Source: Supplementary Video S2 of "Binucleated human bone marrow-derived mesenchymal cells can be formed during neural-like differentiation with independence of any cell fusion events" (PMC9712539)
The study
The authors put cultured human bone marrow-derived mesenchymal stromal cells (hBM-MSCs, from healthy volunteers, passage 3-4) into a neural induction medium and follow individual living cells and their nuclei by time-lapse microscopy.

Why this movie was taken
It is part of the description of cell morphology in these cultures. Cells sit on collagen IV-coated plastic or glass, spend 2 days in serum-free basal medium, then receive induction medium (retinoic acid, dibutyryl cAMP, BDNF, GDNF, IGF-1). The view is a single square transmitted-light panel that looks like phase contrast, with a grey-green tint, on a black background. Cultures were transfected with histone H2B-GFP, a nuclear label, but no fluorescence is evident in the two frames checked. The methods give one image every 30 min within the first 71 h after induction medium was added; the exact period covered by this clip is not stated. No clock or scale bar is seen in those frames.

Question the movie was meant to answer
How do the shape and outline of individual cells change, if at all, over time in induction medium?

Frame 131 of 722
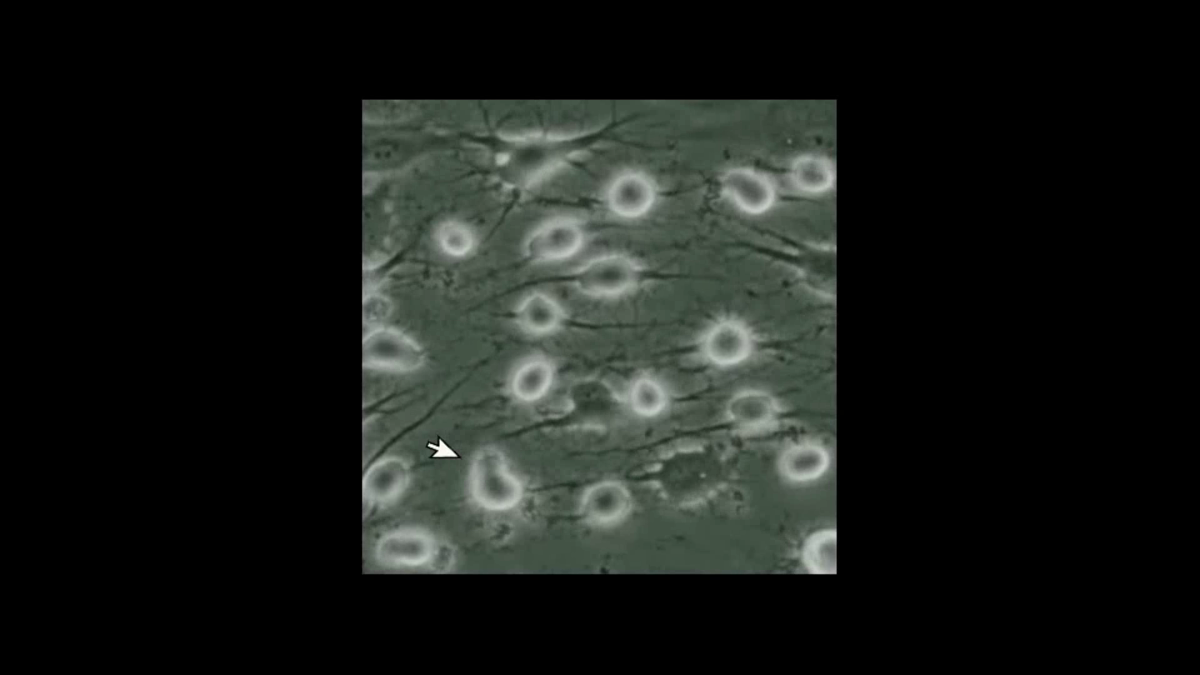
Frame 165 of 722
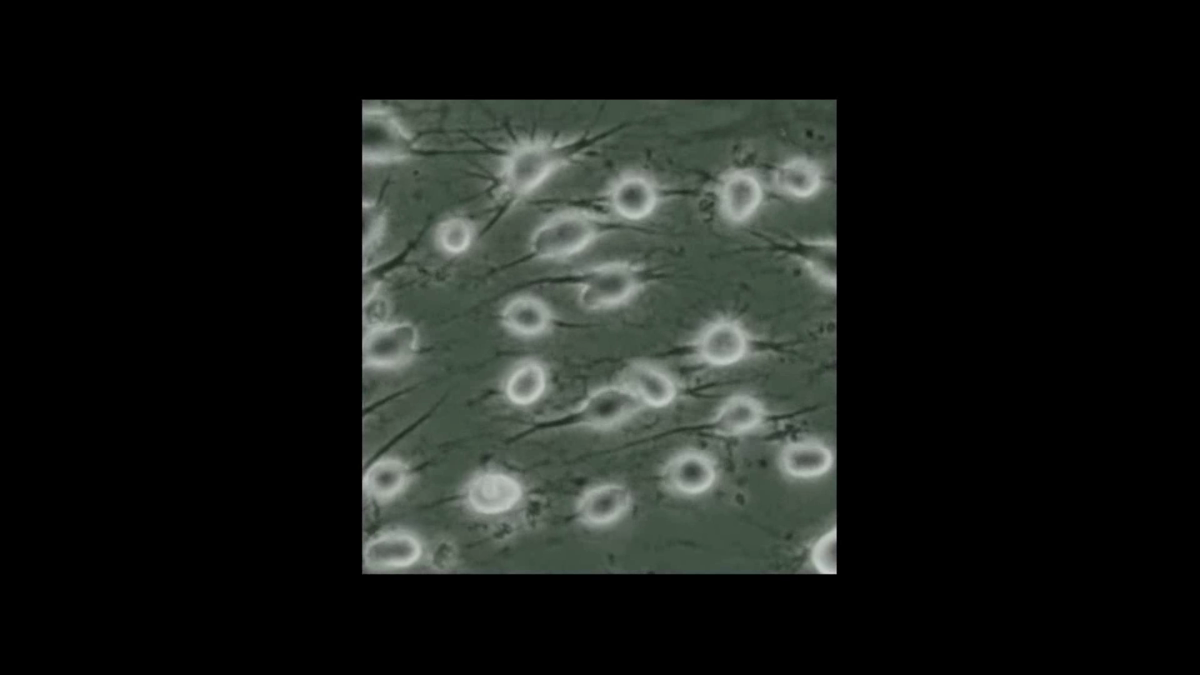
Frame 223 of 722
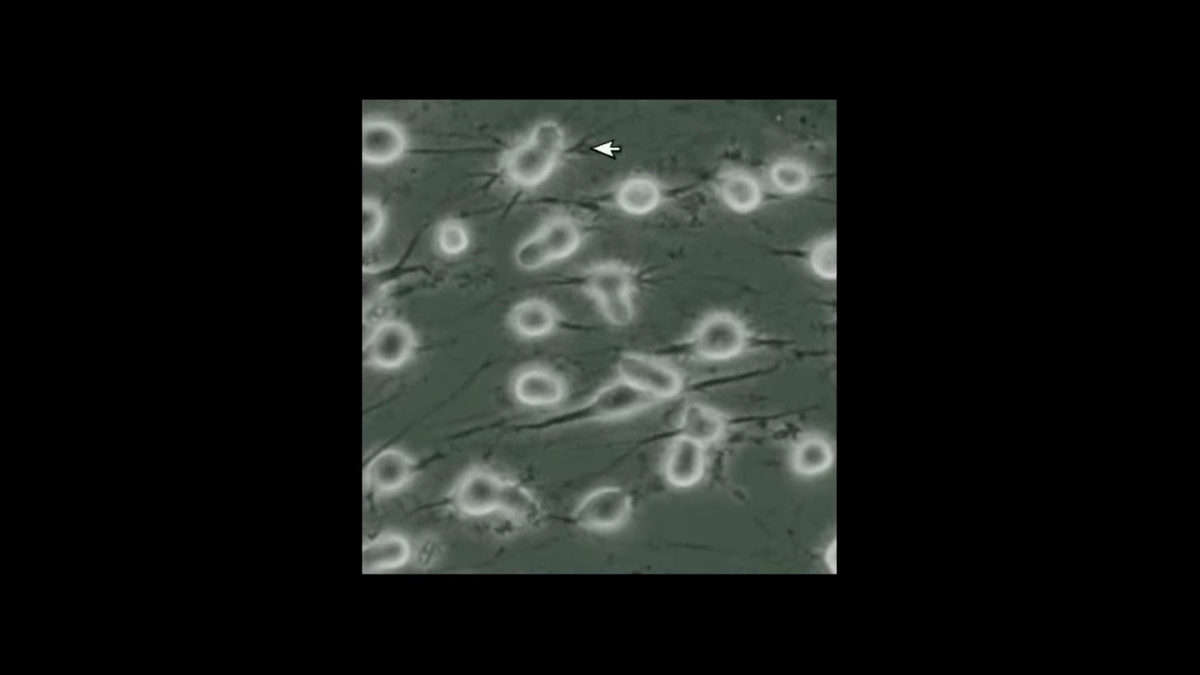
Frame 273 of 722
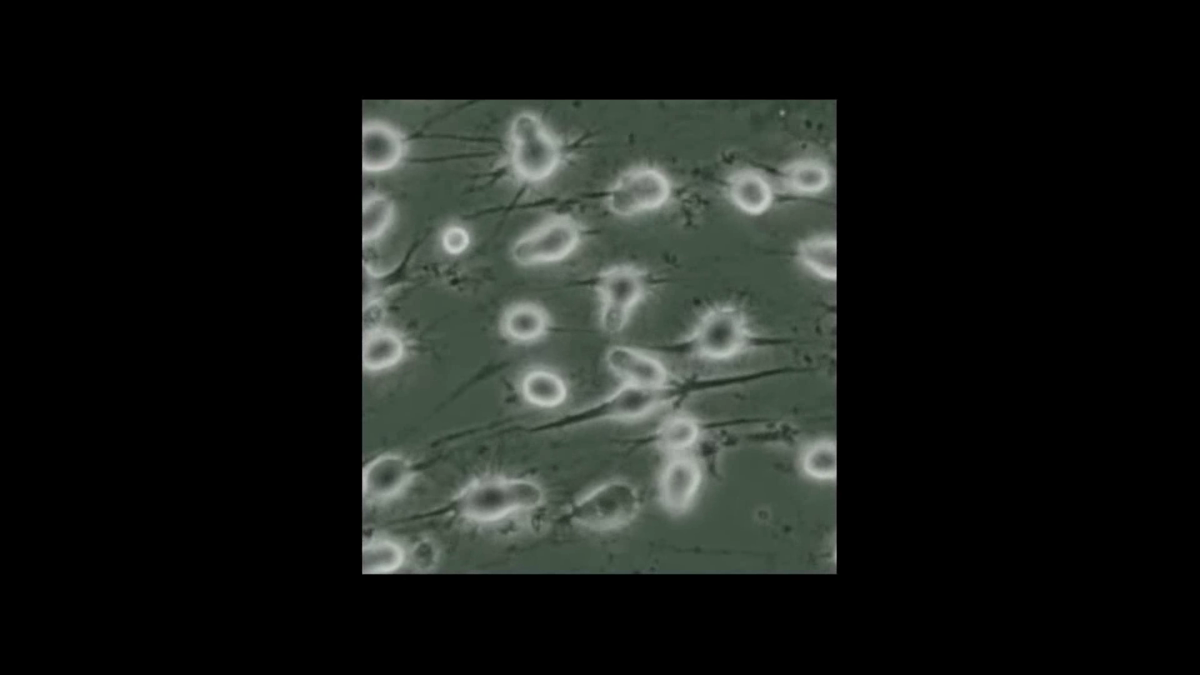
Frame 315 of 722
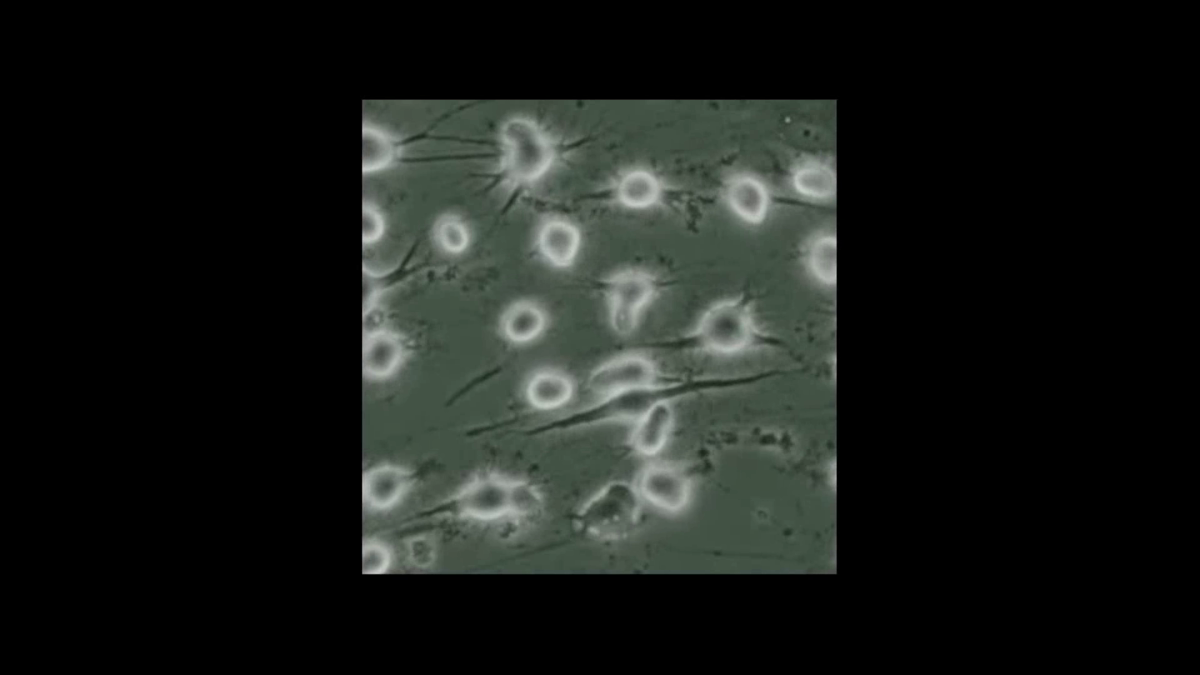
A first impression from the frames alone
Respreading cell returns to nearly the outline it had while collapsing. Seen: in frames 123-131 the collapsing cell has a small bright patch at its left margin and an oblique bright edge at lower right. It then spends most of the movie compact, lobed and intermittently armed. At frames 715-717 it is flat again, with a similar patch, a similar oblique edge and radial spikes in almost the same places. Known: retracting cells leave adhesive remnants and matrix on the substrate, and spreading cells prefer such tracks. Inference: the cell may be reusing an old footprint, so its shape could be reversible along a stored path and not rebuilt from scratch. The body never moved far, so some overlap is expected, and this is one cell. The earlier notes discussed only the repeated lower-left arm, not the whole outline.

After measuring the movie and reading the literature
Re-flattening cell reuses arm directions, not its outline
One stem cell that balled up and flattened again about 35 hours later put its spikes in roughly the same directions as before but did not clearly restore its outline, and only one of the four balling-and-flattening events we could measure showed this clearly.

A flat marrow stromal cell draws in at frames 113-155, stays compact and flattens as the clip ends. The first reader saw the collapsing outline return and suggested a stored footprint.

The outline claim does not hold up. Hand-traced outlines overlap 0.67-0.71 in place, but mirrored, rotated ones reach 0.73-0.79; the late area is smaller and the long upper edge is mostly gone. Frames 715 and 717 are one exposure, the last of 87 real images. The footprint itself needs an adhesion or matrix label, or its ablation; neither can be done here.

What remains is narrower. The left patch, oblique edge and lower-left arm nearly coincide early and late, and spike directions correlate 0.55-0.74. All six target pairs beat every rotation, as do 23 of 24 with shifted centres. Against 64 images of other cells, means are 0.18-0.29 and the best 0.60, so the target is at or near the top, though 8% of late ones equal it on one template. Those images are repeated views of fewer cells, and this cell was picked because it looked alike.

Repeats are poor. Of four collapse-to-respread events measured, only this one is clear. The share of pairs beating at least 95% of rotations is 6/6 here, 14/30 for a lower cell in the same movie (its ring contains neighbours' fibres), 1/16 for an upper-right cell, and 2/6 in Video S5. The reverse transitions in S5 give 0/6 and 3/4. A repeatedly contracting S3 cell gives 14/45, with likeness fading over time; bright patches come and go all round its margin, so a patch alone means little. Whole-image match is weak evidence, since another cell reaches 0.66.

The simplest account is that the cell stayed within about one diameter and used arms partly kept and partly regrown, in a field of aligned fibres. Against continuous anchoring, the pattern almost vanishes at frames 395-445. Chance likeness remains a serious rival, and footprint guidance is neither shown nor excluded.

In the passages and figures seen, the paper reports reversion and repeated switching, not reuse of place or shape; the Fig. S3 images could not be opened. Retraction-fibre memory of shape is known for mitotic cells, and tips slip in one form of non-mitotic rounding. What is left as new is one non-dividing cell matching in spike direction only: a modest case of a known kind.

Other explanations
1. Stored footprint (matrix or membrane remnants) guiding the respreading: about 12%. For: directions return after near-complete loss; long-lived footprints are known. Against: outline beaten by mirrored outlines; 3 of 4 events are not clear; the cell barely left its site, so footprint and simple persistence cannot be separated. The needed tests (paxillin/fibronectin imaging, footprint ablation) cannot be run here.
2. Common fibre alignment plus stage-generic halos, chance resemblance: about 25%. For: fibres at 169-177 deg around the cell; other cells reach 0.60; a different S5 cell reaches image match 0.66 when freely rotated or mirrored. Picking this one cell because it looked alike also inflates its score. Against: the target is at or near the top of 64 other-cell comparisons.
3. Artefact (drift, splice, copied frame, debris): about 3%. Successive shifts sampled are about a pixel and neighbours differ between early and late images.

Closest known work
Nearest: PMC7614879 (opened in passages). Same: retraction fibres keep a memory of the spread shape and cells respread into the old footprint, scored by Jaccard index. Differs: mitotic, fast, epithelial. What is left as new is one non-dividing marrow stromal cell over about 35 h, matching in spike direction only.
PMC10165398 (opened in passages): non-mitotic rounding leaves retraction fibres whose tips slip; differs in enzymatic detachment, and respreading was on transfer to a substrate.
PMC8257581 (opened in passages): migrating cells leave fibronectin/laminin footprints that steer later paths; concerns trajectories, not shape.
PMC10431708 (abstract opening only): fibroblast tracks as spatial memory.
PMC8187441, PMC10848534 (opened in passages): same group, rounding and reversion; passages read do not address outline reuse.

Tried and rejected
Outline return by traced overlap: mirrored outlines score higher. Whole-image match as proof: a different cell scores about as high, and in S5 collapse1-to-respread2 rank 1 is reached in 0 of 12 pairs. Unbroken arms as sole account: lost at f395-445. Centre-choice artefact: tested, not the cause. Repeat in two further S2 cells: 14/30 and 1/16 pairs, with fibres of neighbours in the ring of the lower cell. S2 as a crop of S1, to follow the cell longer: no match, best 0.37. Fixed-debris registration: too weak. S15: viewed only, blebs and debris.

